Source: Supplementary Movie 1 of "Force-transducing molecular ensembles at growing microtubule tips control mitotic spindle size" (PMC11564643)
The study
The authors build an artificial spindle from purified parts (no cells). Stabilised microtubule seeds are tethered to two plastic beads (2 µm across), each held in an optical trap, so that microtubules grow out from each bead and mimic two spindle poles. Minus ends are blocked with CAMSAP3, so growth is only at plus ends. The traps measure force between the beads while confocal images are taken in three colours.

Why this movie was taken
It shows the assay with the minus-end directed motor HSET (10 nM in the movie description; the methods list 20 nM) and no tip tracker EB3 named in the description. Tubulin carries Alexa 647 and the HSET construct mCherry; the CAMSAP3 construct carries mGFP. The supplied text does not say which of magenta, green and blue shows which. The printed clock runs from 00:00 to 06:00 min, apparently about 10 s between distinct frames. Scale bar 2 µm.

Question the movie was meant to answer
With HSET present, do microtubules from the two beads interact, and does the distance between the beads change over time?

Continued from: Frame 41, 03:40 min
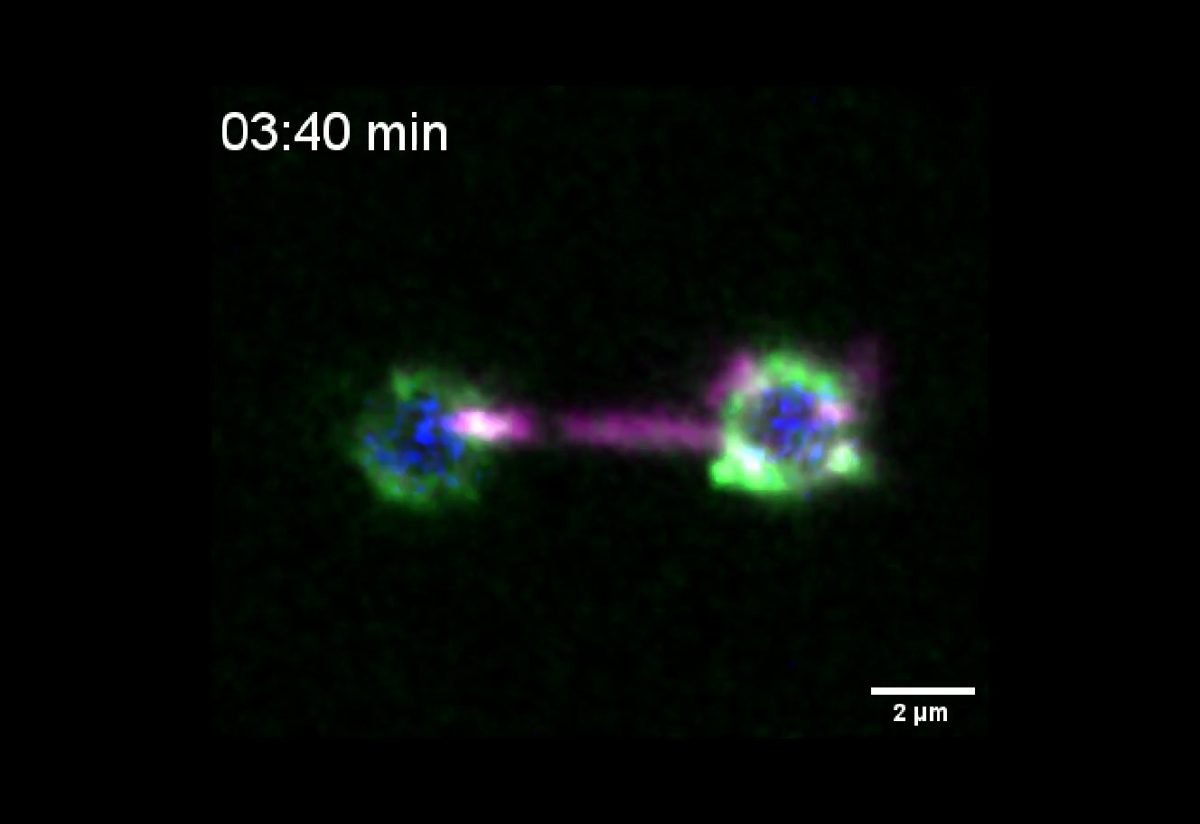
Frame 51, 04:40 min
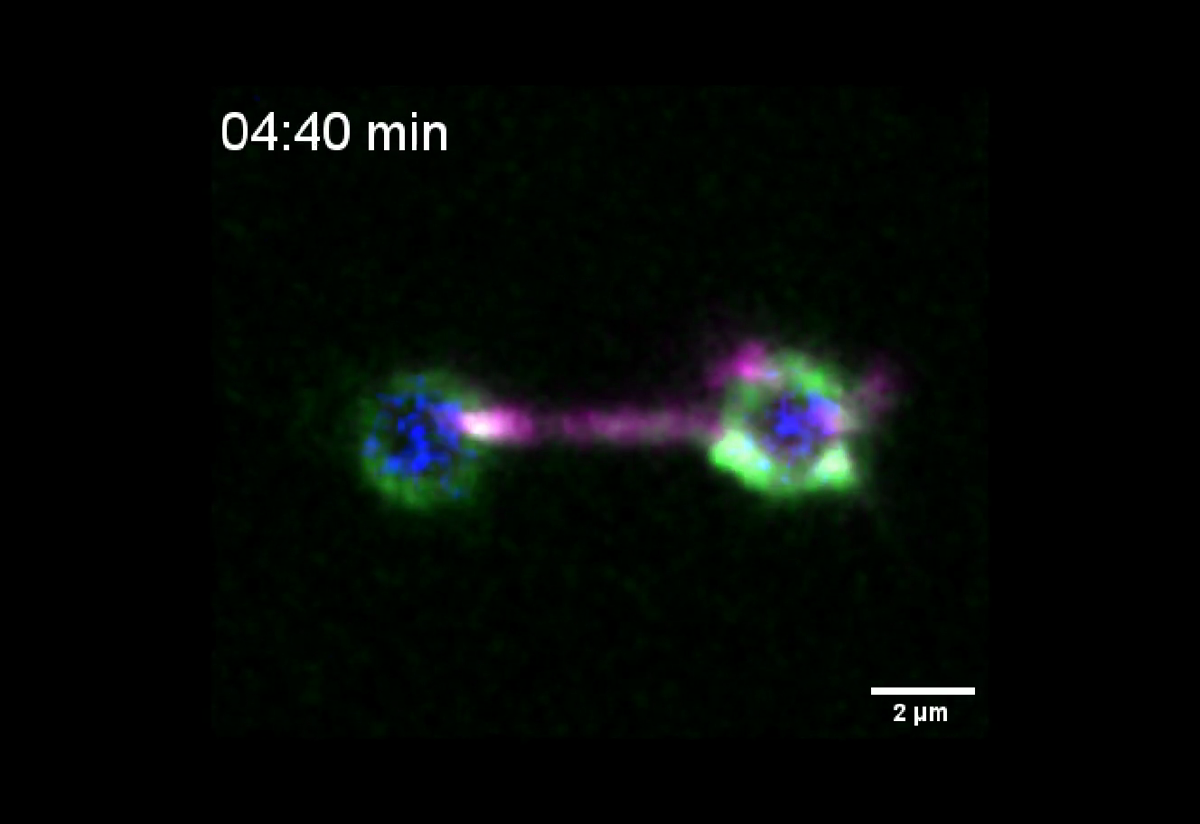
The two arrays settle into a nearly continuous link. The dim gap between the second bead's stub and the first bead's bundle begins to fill at 03:50, when its faintest point rises from about 30% to 45% of the bundle's brightness, and it reaches about half by 04:40, while the bundle stays straight and in line with the stub. Covering roughly half a micrometre in about a minute is compatible with plus-end growth, unlike the earlier sudden bridging, though small shifts in focus could also contribute. The join remains dim, so only a few filaments probably span it.

The bundle's tubulin signal weakens slightly, perhaps through bleaching or filament loss, but the coat signal on it holds steady. If that signal is HSET, as seems most likely, motors stay on the bundle and probably keep it crosslinked.

The second bead's cluster keeps its place, but the first bead rolls slowly: its coat patches and side fibres turn together by about 12°, carrying the side fibres away from the gap and a bright patch toward the bundle. The bundle's root shifts by only about 0.2 µm in the same sense, so it partly follows the bead. An off-centre pull through the link could turn the pole this way, although drift or slow thermal rotation could too. Spacing remains near 7 µm: the link persists without visible inward pulling, though small forces could still load the traps.

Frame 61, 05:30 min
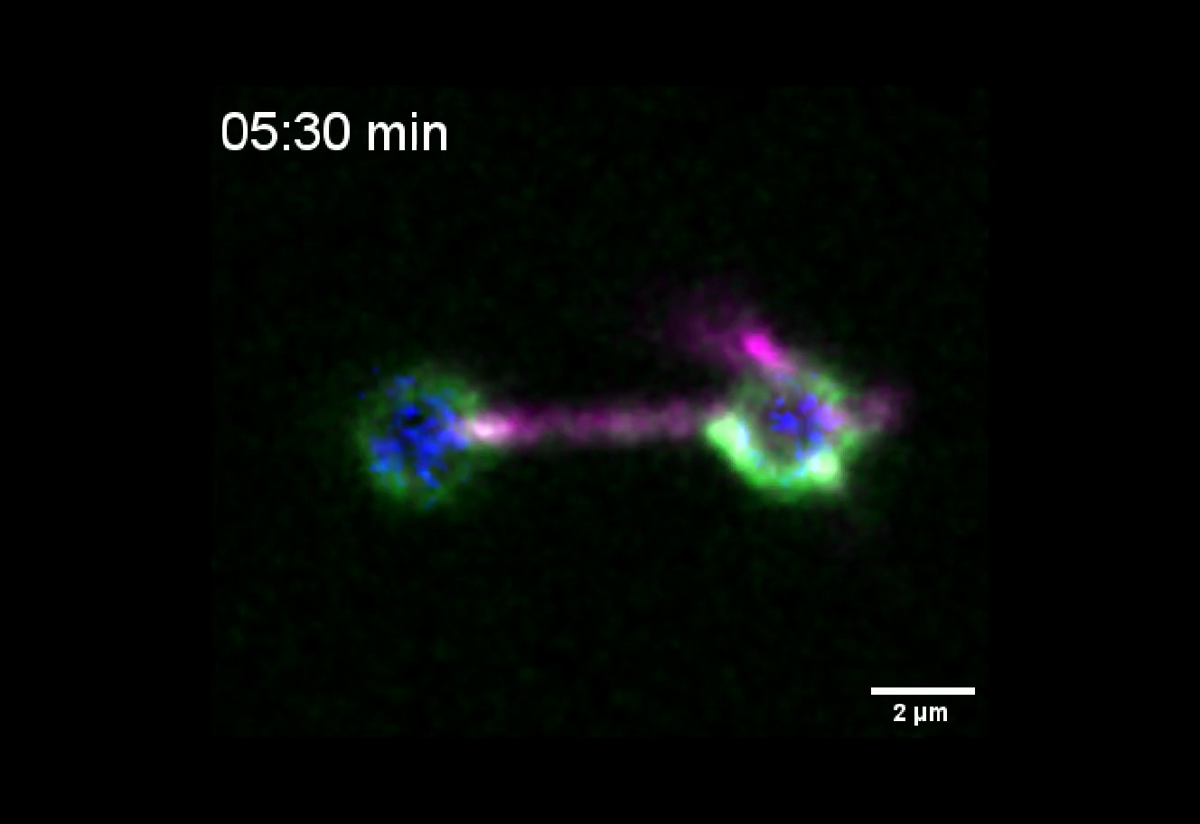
The link between the poles holds and fills further: its faintest point rises from about half to about 70% of the bundle's brightness, so the bundle joins the second bead's stub with a more even tubulin signal. Some crosslinks or overlaps therefore probably persist. The second bead's small cluster dims a little more by 05:30, perhaps through focus, bleaching or loss of protein.

The first bead keeps rolling in the same direction, by another 12–14° with the largest step at 05:10. Its coat patches and side fibres turn together, bringing the bright patch up to the bundle's root.

On that bead's shoulder, the side fibres sharpen by 05:20, and by 05:30 they form a bright rod trailing a faint fan that reaches about 2 µm from the surface. The rod sits on the root of the strand that bridged the poles in the first two minutes, now carried round by the turning bead. Its reach grows by about 0.6 µm in the last 10 s, faster than plus ends usually grow, so existing filaments probably swung into focus as the bead turned. These fibres stay outside the bundle, so HSET has not gathered the whole array.

Spacing remains near 7 µm: a lasting link, but no visible inward pull.

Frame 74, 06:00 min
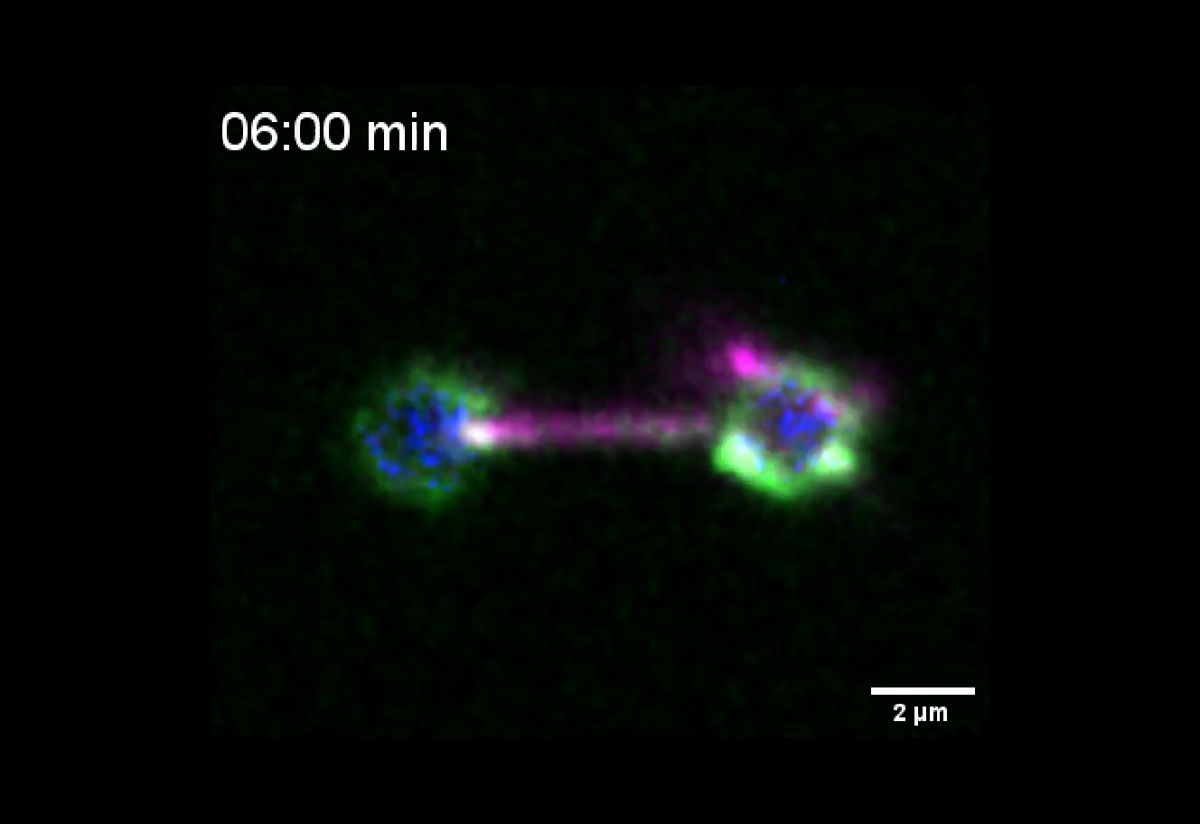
The first bead springs back in its trap while its microtubule link to the other pole survives to the end of the movie. Until 05:50 its slow roll comes to rest, about 45° from where it lay in the first two minutes, and the side fibres splay into a fan. In the last 10 s the side rod, the opposite fibres and the coat patches all turn about 20° together in the opposite direction, undoing nearly half of that roll. A bead wound up by off-centre pull through its filaments would recoil like this when a crosslink or tether slips. A thermal turn is also possible, and one recoil cannot separate them. The fan also dims and shortens by about 0.4 µm, probably through tilt, although plus-end shrinkage could add to this.

The bundle shifts less than the coat patches, by about 0.1 µm at its root, and still points at the second bead, with the join at its most even, over 80% as bright as the bundle. Its root may therefore pivot on flexible seed tethers, with HSET crosslinks or overlaps holding its far end. If something slipped, it was not the whole link.

The second bead's cluster brightens again by 06:00, so its dimming at 05:30 was probably at least partly focus or orientation, but it remains far smaller than at the start. Spacing ends near 7 µm: the arrays formed a lasting link without visible shortening, though forces too small to move the beads visibly remain possible.

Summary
Two trapped beads stand in for spindle poles. Microtubules grow from them at plus ends because CAMSAP3 blocks the minus ends. HSET, known elsewhere to crosslink filaments and move toward minus ends, could bundle the arrays and pull the poles together.

At 00:00 a bridge, densest beside the first bead, already spans the gap to a cluster, probably HSET-rich, on the second. It fades by 00:20, then the arrays repeatedly gather and loosen: a strand forms by 01:00, spreads by 01:20, re-forms as an arched link at 01:40 and straightens by 01:50. The link opens again by 02:40. Several changes outpace plausible plus-end growth, so zippering by HSET or filaments moving through focus is more likely.

From 02:50 one straight bundle, carrying more of the probable HSET signal, lines up with the second bead's short stub, while the cluster there shrinks. The gap fills from about 03:50, and this link lasts until 06:00. Meanwhile the first bead rolls slowly through about 45°, then springs back by about 20° in the last 10 s.

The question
The movie answers this partly. Microtubules from the two beads probably interact: contacts come and go early (01:20, 01:50), then a nearly continuous, straight link persists from about 03:50 to 06:00 (04:40 and 06:00 frames), becoming more even with time. Its survival while the first bead rolls and recoils supports a physical connection, but filament polarity and antiparallel overlap are not visible, and proximity alone could mimic contact.

The distance between the beads does not change measurably: it is about 7.1 µm at 00:00 and 06:00, with an error of perhaps 0.15 µm. This rules out large inward movement, not force, because stiff traps can register piconewton loads at displacements too small to see here.

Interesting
First, the poles are unequal: the second bead keeps a short stub and a compact cluster while the first bears most filaments. The cluster loses about two thirds of its bright area between 02:30 and 04:40, mostly by 03:40, while the first bead's coat hardly fades up to 03:20. HSET may leave it, or it may tilt out of focus. Confidence is low; z-stacks, and repeats without HSET or with a motor-dead mutant, would test this.

Second, early links are reversible, but the later one lasts. The probable HSET signal relative to tubulin on the bundle is about 0.2 at 01:20–02:30, rises to about 0.4 by 02:50 and 0.5–0.6 after 04:40. Crosslinks may accumulate until detachment becomes rare. The step at 02:50 is too fast for bleaching, but the later rise could come from tubulin bleaching. I am fairly sure of the sequence, less of the cause; HSET titration and the force trace, especially across 01:50–02:40 and after 03:50, would help.

Third, the first bead winds up and recoils. Its coat patches and fibres turn together in one direction from about 02:30 to 05:50, then partly reverse in one step. An off-centre pull through the bundle could wind it and a slipping crosslink release it, so load may have gone into rotation rather than spacing. I am confident of the turn, not of the cause. Repeats without HSET, faster imaging and the force trace at 05:50–06:00 would separate this from thermal rotation or flow.

